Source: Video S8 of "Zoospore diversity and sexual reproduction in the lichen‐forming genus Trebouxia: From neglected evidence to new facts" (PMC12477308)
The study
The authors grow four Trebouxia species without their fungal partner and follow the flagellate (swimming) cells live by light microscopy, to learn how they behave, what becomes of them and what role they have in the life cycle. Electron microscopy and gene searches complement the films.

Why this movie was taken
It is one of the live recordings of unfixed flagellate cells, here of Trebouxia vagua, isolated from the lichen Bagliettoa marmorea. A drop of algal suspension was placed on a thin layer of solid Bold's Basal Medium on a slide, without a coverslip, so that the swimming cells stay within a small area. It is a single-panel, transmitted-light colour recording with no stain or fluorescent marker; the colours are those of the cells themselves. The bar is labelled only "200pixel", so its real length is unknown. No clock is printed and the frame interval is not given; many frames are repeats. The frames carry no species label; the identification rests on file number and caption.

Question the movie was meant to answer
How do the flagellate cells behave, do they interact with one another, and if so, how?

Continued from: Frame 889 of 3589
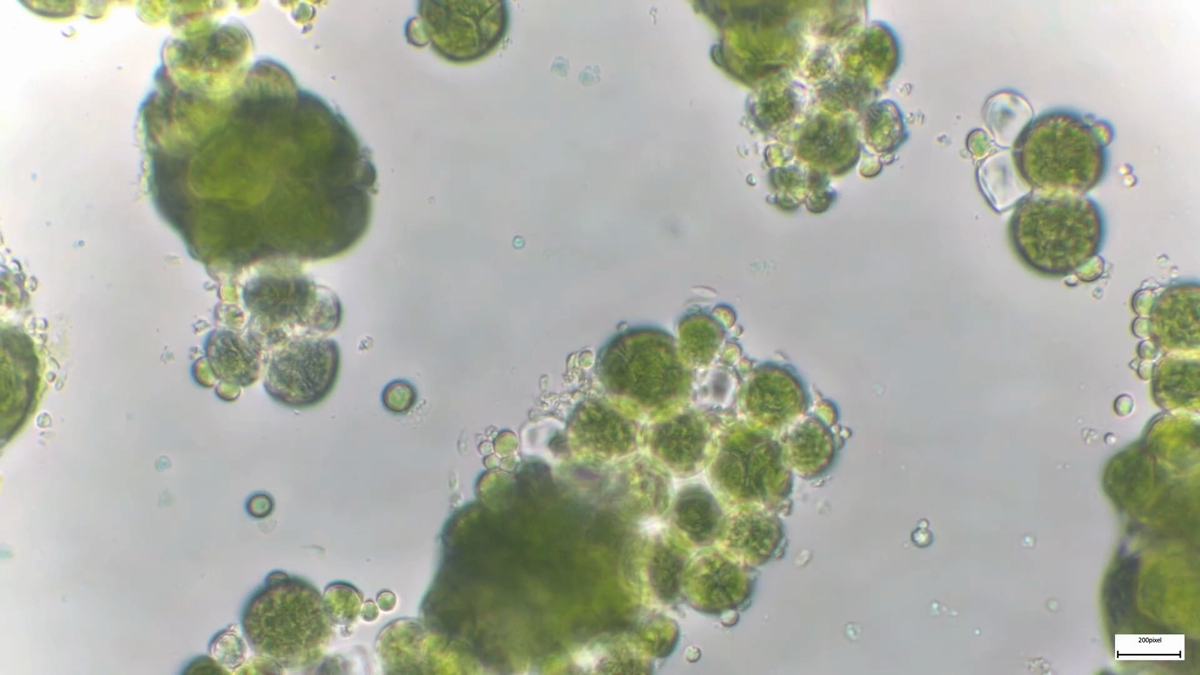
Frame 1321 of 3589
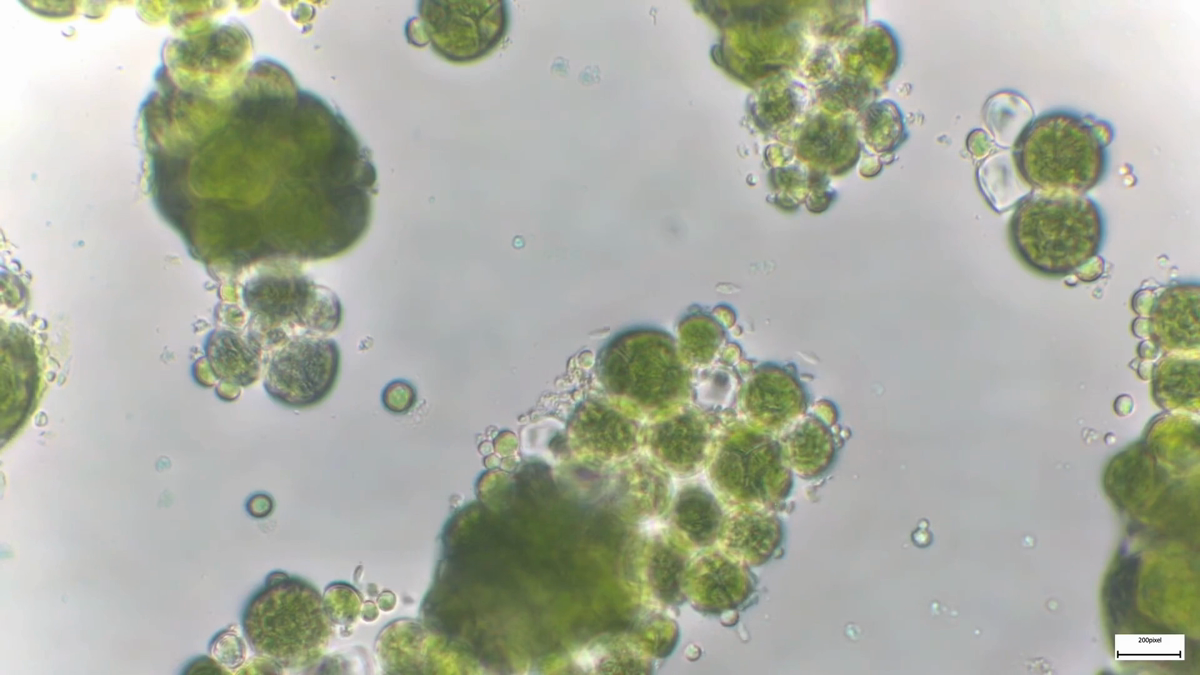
The flagellates are still circulating around the central clump after this much longer interval, so their loose retention there is a lasting behaviour, not a brief phase after release. Slender cells pass the shoulder of the large top cell, turn up on the envelope-bearing flank and revisit the liquid above the smaller top cell, where one lies nearly level at the end.

Not all keep moving. The settled, probably fused body beside the large top cell has not left its walled neighbour, and the slender swimmer parked beside a small round cell at the border cell stays throughout, only tilting. Swimmers can therefore stop against walled cells for long periods, although the parked one has not yet rounded up.

By the end, pale bodies lie beside the small walled cells of the lower-left clump, where none was evident before. Other clumps therefore seem to draw or hold swimmers too, which fits a general response to walled cells or their surrounding liquid. They lie close but separate.

In the clear pocket, moving bodies come and go, and at the end only the fixed shade is clear, so they may have slipped out of focus or out of the pocket. No new joined pair or opening sporangium is visible.

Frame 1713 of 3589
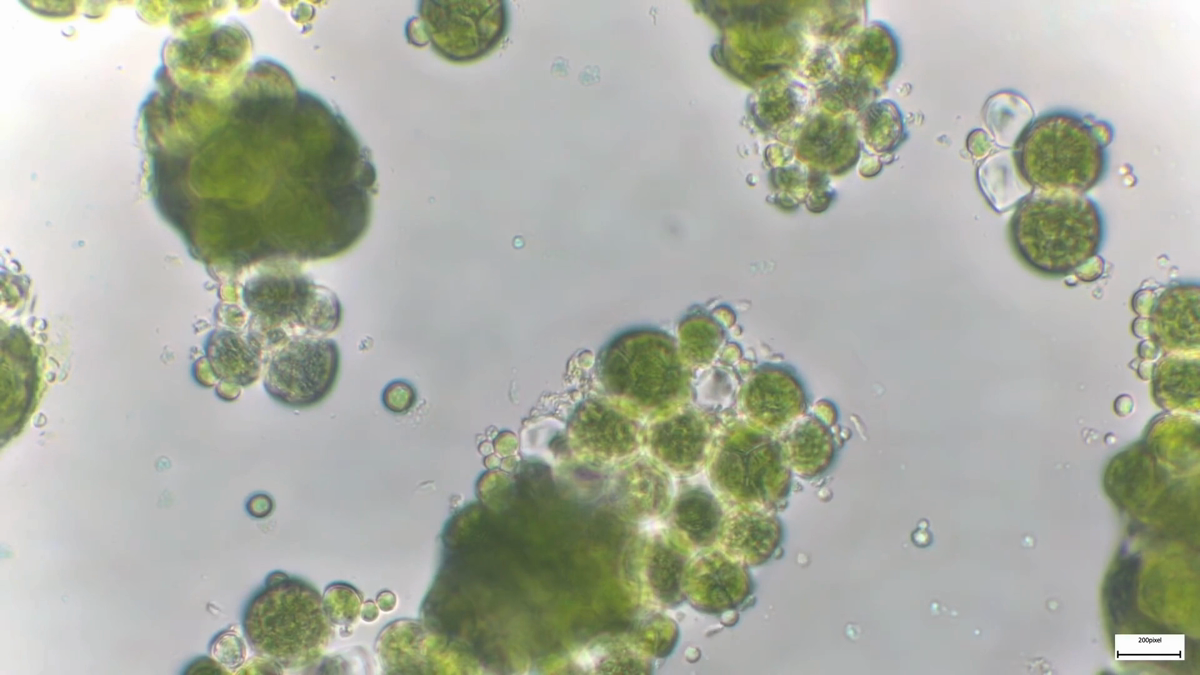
The flagellates are still patrolling the central clump, and encounters along its top recur. In several successive views two slender cells lie close together there: nearly parallel above the smaller top cell, then almost end to end, then splayed in a V beside or above the large top cell. Later only separate bodies are distinct. Gametes testing one another before fusion could look like this, but so could swimmers crossing on a crowded route. The same two cells cannot be followed, and no merger is seen.

Off the lower outer flank, one encounter can be followed. Two pale bodies lie side by side around frames 1345–1363 and then part. One comes to rest against the small walled cells and rounds up there, so it has probably settled. The other drifts slowly away down the flank, mostly round but lengthening at times, which fits a turning swimmer seen end-on rather than a fusion product.

The two bodies have left the lower-left clump, so visits there are also brief. In the clear pocket, small dark bodies again appear at the edge and cross the fixed shade, and no walled cell opens.

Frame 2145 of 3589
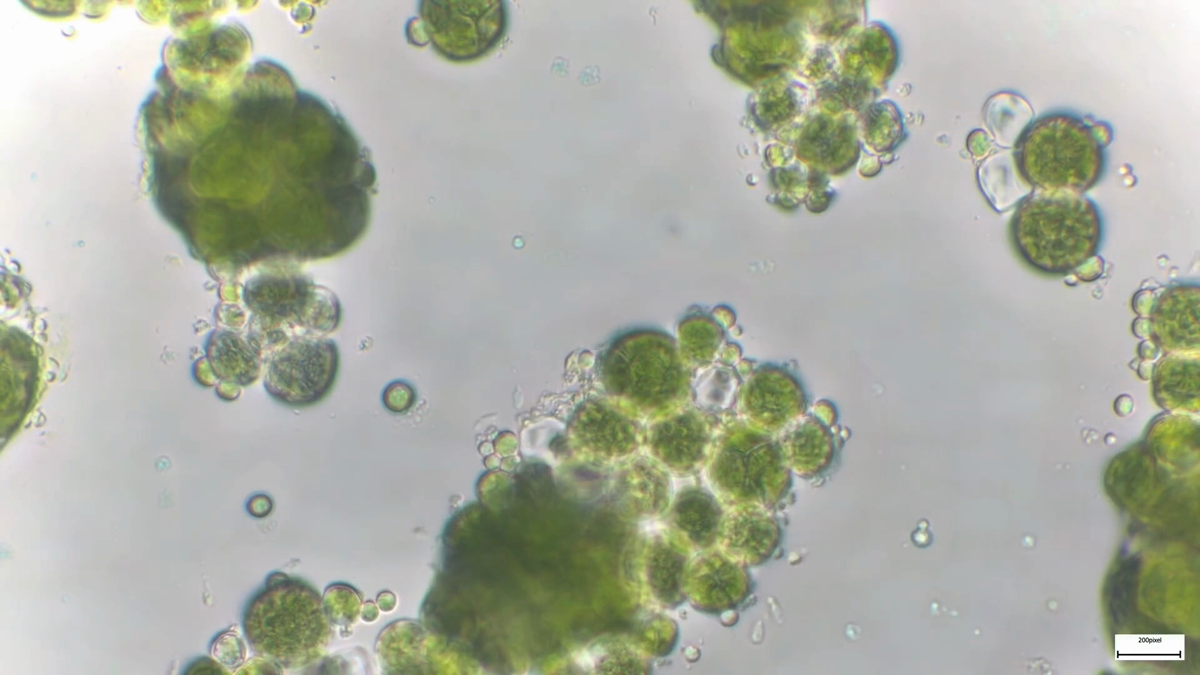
The flagellates gather briefly along the top of the central clump and then disperse. Early on, three slender cells lie at different angles around the smaller top cell and two more sit over the neighbouring shoulder. Two then lie close together farther down the outer flank, and later few remain along the top. Gametes testing partners could produce such encounters, but so could swimmers crossing on a shared route; no pair stays joined.

The pale, rounded body drifting down the lower flank does not stay, as expected of a turning swimmer. Rounded and elongated bodies replace one another there. At the end, two cells, one slender and one pear-shaped, lie nearly parallel beneath this flank, close but with separate outlines: the clearest free-swimming candidate pair to follow next.

In the clear pocket, single dark bodies cross the fixed shade, which gives the two-lobed and branched outlines, and at times slip to the pocket's rim or disappear, so the pocket may not be closed. The settled, probably fused body is still in place. Walled cells remain closed.

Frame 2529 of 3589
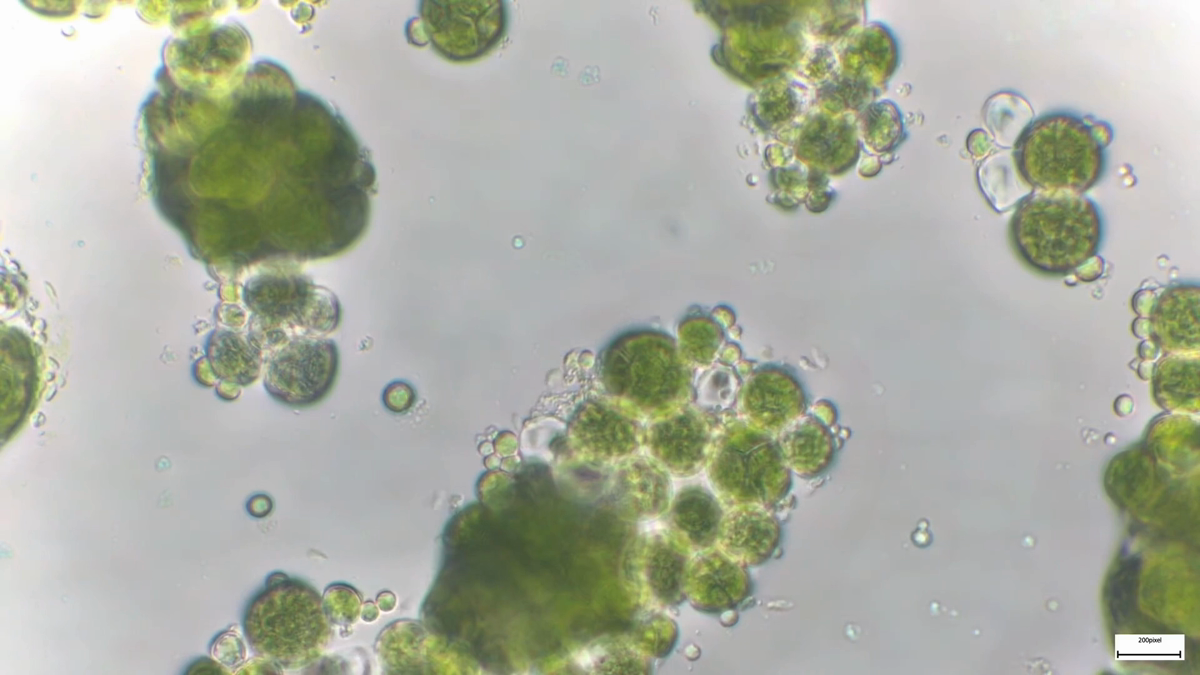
A flagellate settles in this interval. At the border cell, a slender swimmer works up along the wall between about frames 2245 and 2365, comes to rest beside a small round cell and stays there to the end, its outline beginning to shorten. This is how a swimmer behaves when it stops and starts to round up. The swimmer parked earlier on the far side of the same round cell is still there.

Beneath the central clump's lower flank the candidate pair parts: the pear-shaped cell swims off, while the slender one swings level and then holds one place for the rest of the interval as others pass. It is a lingering swimmer, not a merged pair.

The flagellates otherwise keep circulating. Toward the end, a slender swimmer passes the upper outer flank, and two bodies then lie close together, possibly touching, just off it. Partner testing by gametes could look like this, but so could a chance meeting on the shared route.

A slender cell now lies above the lower-left clump, so visits there continue. In the clear pocket, a moving dark body passes near the fixed shade. No walled cell opens.

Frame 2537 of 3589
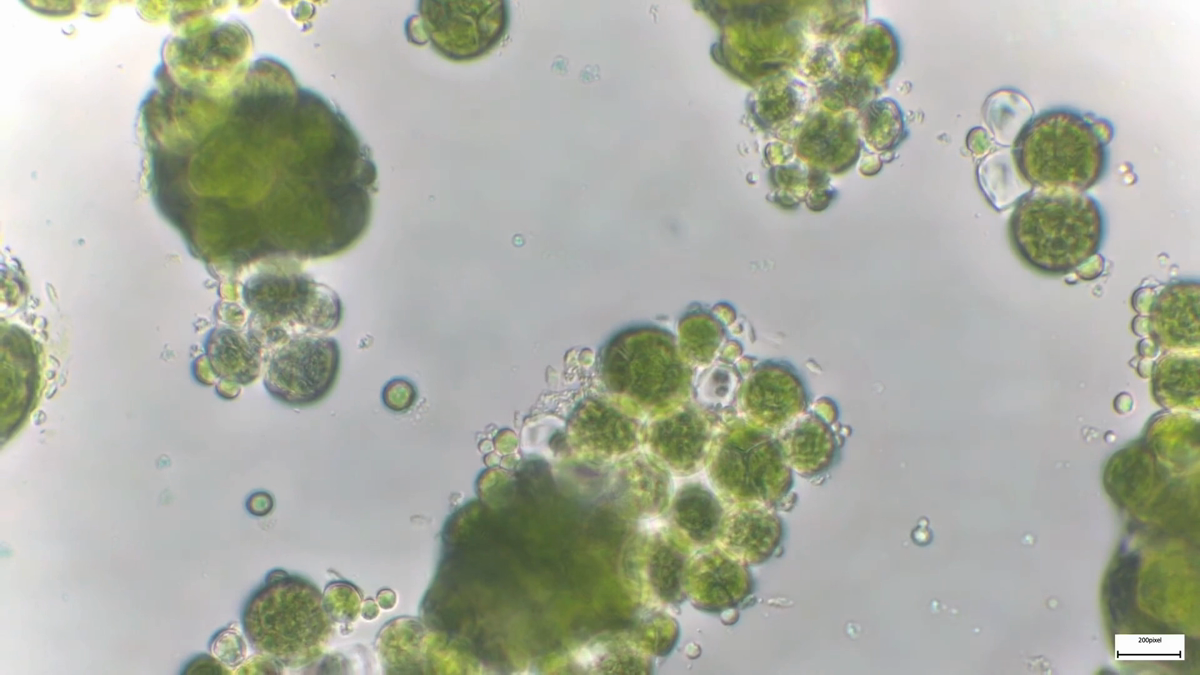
The flagellates near the upper outer flank separate, so the possible touching pair I flagged was a passing contact, or two cells overlapping in the view, rather than a fusion. The two bodies that lay close together are soon seen apart. By the end, one slender, oblique cell lies alone off the shoulder, while others are closer to the smaller top cell. Gametes may touch and part before finding a suitable partner, but swimmers simply crossing paths would do the same.

The level, elongated body beneath the lower flank stays in place while its neighbours move: one swimmer lingering away from any wall.

The slender cell above the lower-left clump has left. Another pale body appears beside the dense part of the central clump while that cell is still in view, so they are different swimmers. In the clear pocket, one compact dark body lies just beneath the fixed shade, which makes the dark area look two-lobed. The walled cells stay closed.

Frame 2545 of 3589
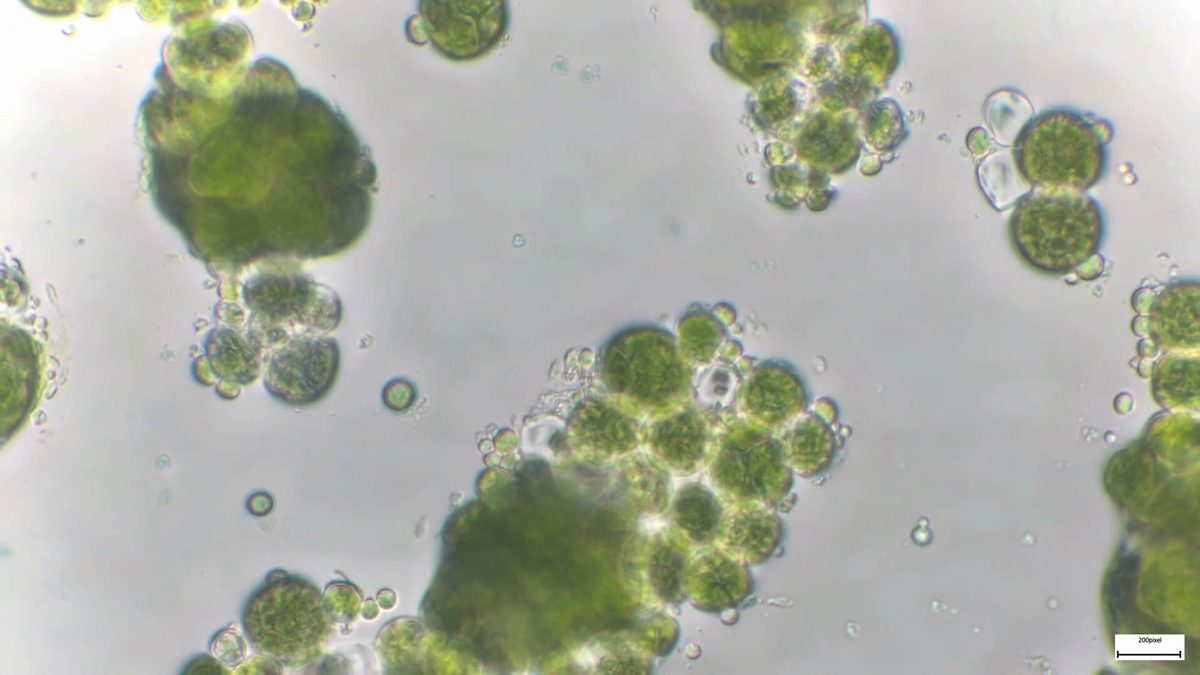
The flagellates near the smaller top cell meet again. Slender cells there start separate and at different angles. By the end they have come together beside a small walled cell as a compact, irregular body with outlines projecting in several directions, as though two or more swimmers were touching or crossing. Gametes test partners in this way before pairing, but crossing swimmers would look the same. Fusion is not shown.

Off the neighbouring shoulder, the solitary oblique cell becomes shorter and rounder while staying nearly in place. It is probably turning end-on, as earlier rounded bodies did, rather than settling. The pale body beside the dense part of the clump swings from level to upright with little travel, so swimmers can reorient while pausing. The elongated body beneath the lower flank still lingers.

In the clear pocket, the two-lobed look persists because one dark body stays just beneath the fixed shade; only the lower lobe is a movable cell. The walled cells stay closed.

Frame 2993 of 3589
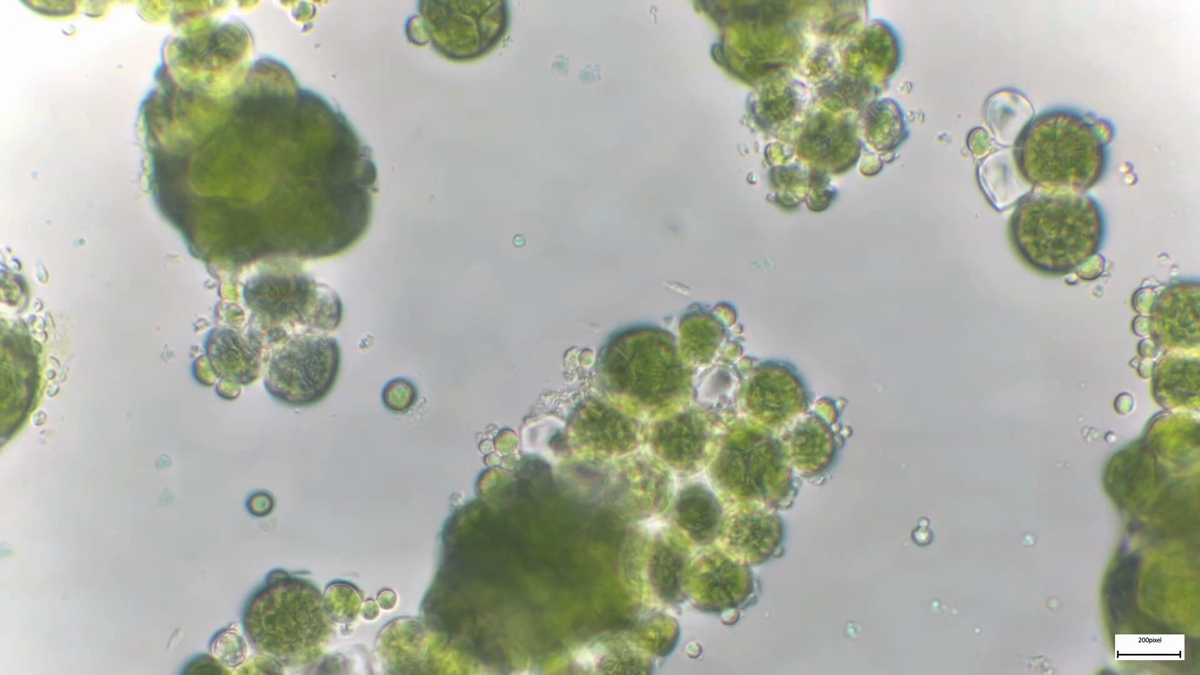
The flagellates keep visiting and leaving the central clump, while some that have stopped begin to change shape. At the border cell, the swimmer that came to rest beside the small round cell becomes shorter and broader, and another slender one moves in beside two neighbouring round cells and stays. Beside the large top cell, the settled, probably fused body turns from elongated to nearly oval. Shortening and rounding against walled cells fits settling, the step before a new wall in zoospores and in zygotes alike.

By contrast, the lingering swimmer beneath the lower flank holds its place until about frame 2797 and then swims off whole, so a long pause alone does not mean settling.

Along the top, rounded and slender bodies replace one another, two at a time midway but separate. By the end, an elongated body lies clear of the walls there, with a broad, perhaps doubled outline. It could be two swimmers side by side, as in gamete pairing, or one flattened cell.

An oblique swimmer is again beside the lower-left clump. In the clear pocket, dark bodies keep crossing the fixed shade and at the end one is only faint. The large walled cells remain closed.

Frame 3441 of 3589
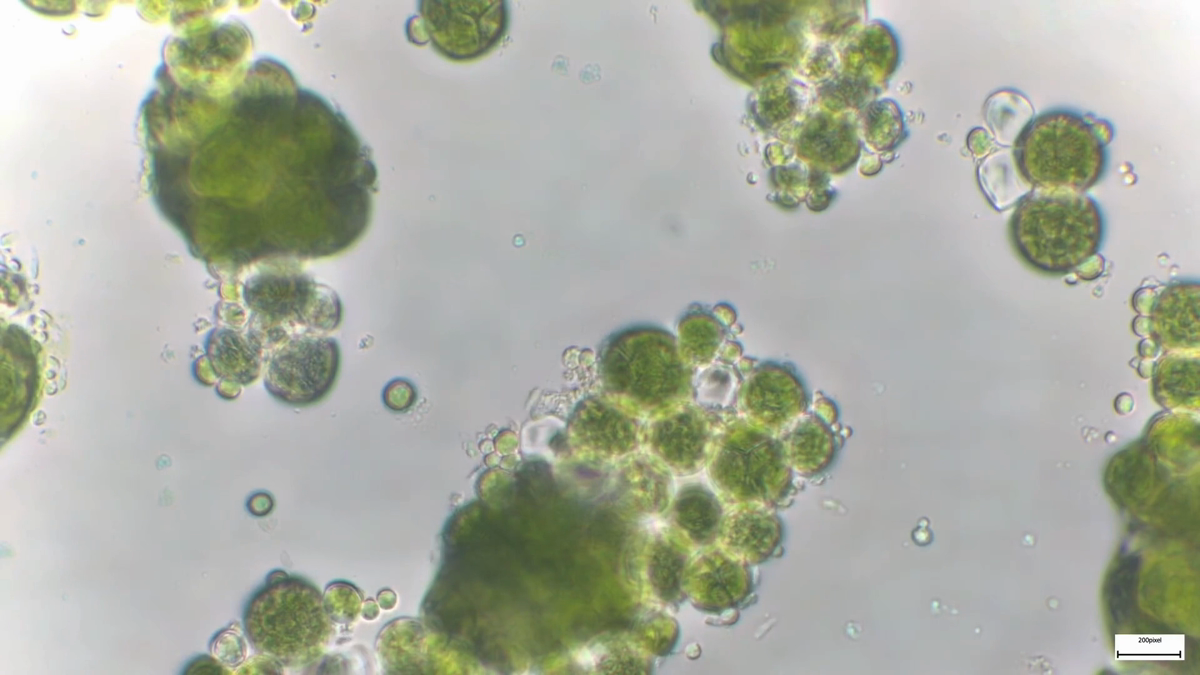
The probable fusion product has now rounded up. By about frame 3300 the settled body beside the large top cell is a round, grainy cell against its walled neighbour, having started as a long, broad one; a young zygote would be expected to do this, though a settled zoospore would too. At the border cell, the swimmer that settled later is also nearly round, whereas the slender one parked beside it shifts down the wall, and a slender cell is again close to that place near the end. Settling is therefore lasting for some cells and reversible for others.

The candidate pair above the central clump swims off as one unchanged body, never parting, so it was most likely a single flattened cell.

Other swimmers work much of the envelope-bearing flank. They appear in turn at the large top cell's shoulder, among the small walled cells and down beside the dense part, again suggesting loose retention, perhaps by chemical cues.

Near the end, two elongated bodies with broad outlines lie off the opposite flank. One arrives already broad and single, which argues against two gametes joining there.

The clear pocket's dark bodies come and go over the fixed shade. The large walled cells remain closed.

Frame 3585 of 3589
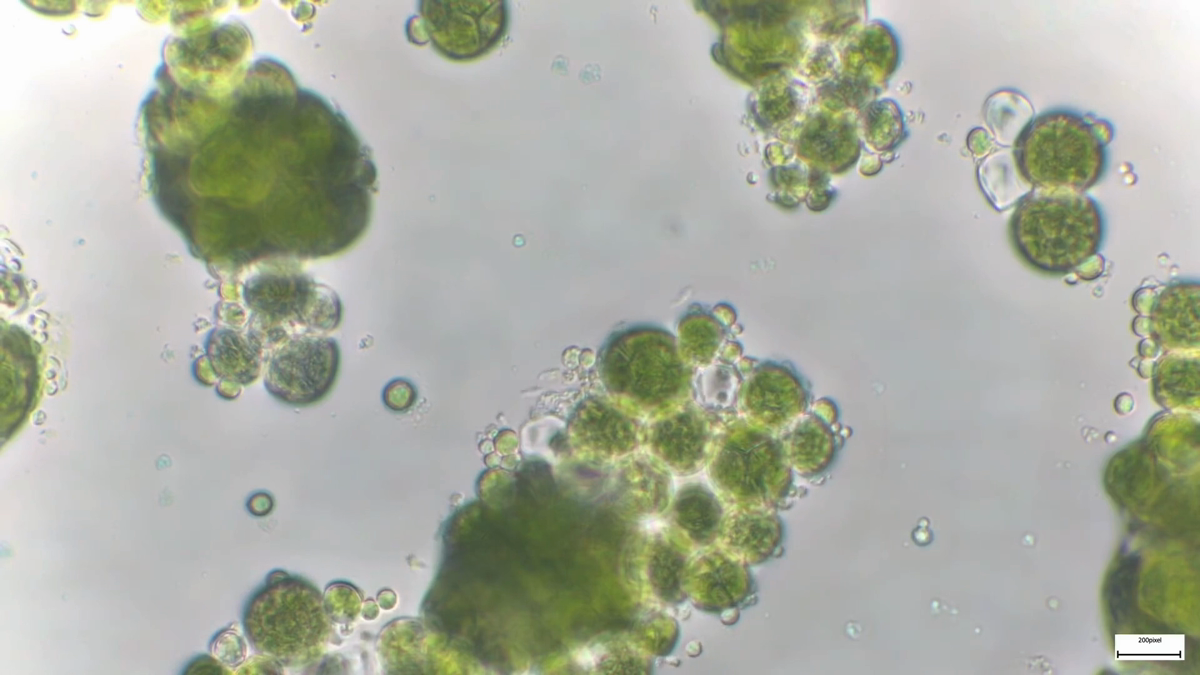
The flagellates are still active as the film nears its end, most circulating loosely around the central clump while a few remain settled against walled cells. Several soon lie off the envelope-bearing flank, and some work down beside the dense part. One body there briefly looks hooked or doubled, but only separate or single bodies are clear afterwards. Activity then shows again at the top, where a slender oblique cell appears above the large cell's shoulder, followed by an elongated form near the smaller top cell.

The two broad bodies off the opposite flank have both left their places. The one nearest the lower cells turned narrow as it swam off, so it was a single flattened swimmer seen face-on and then edge-on, not a pair. Repeated close approaches could still be gametes testing partners, but crossings on a shared route would look similar.

The round, grainy cell beside the large top cell, the probable fusion product, has kept its place and shape. In the clear pocket, one small dark body lies below the fixed shade. The large walled cells stay closed, so continued swimming here does not depend on any release seen in the film.

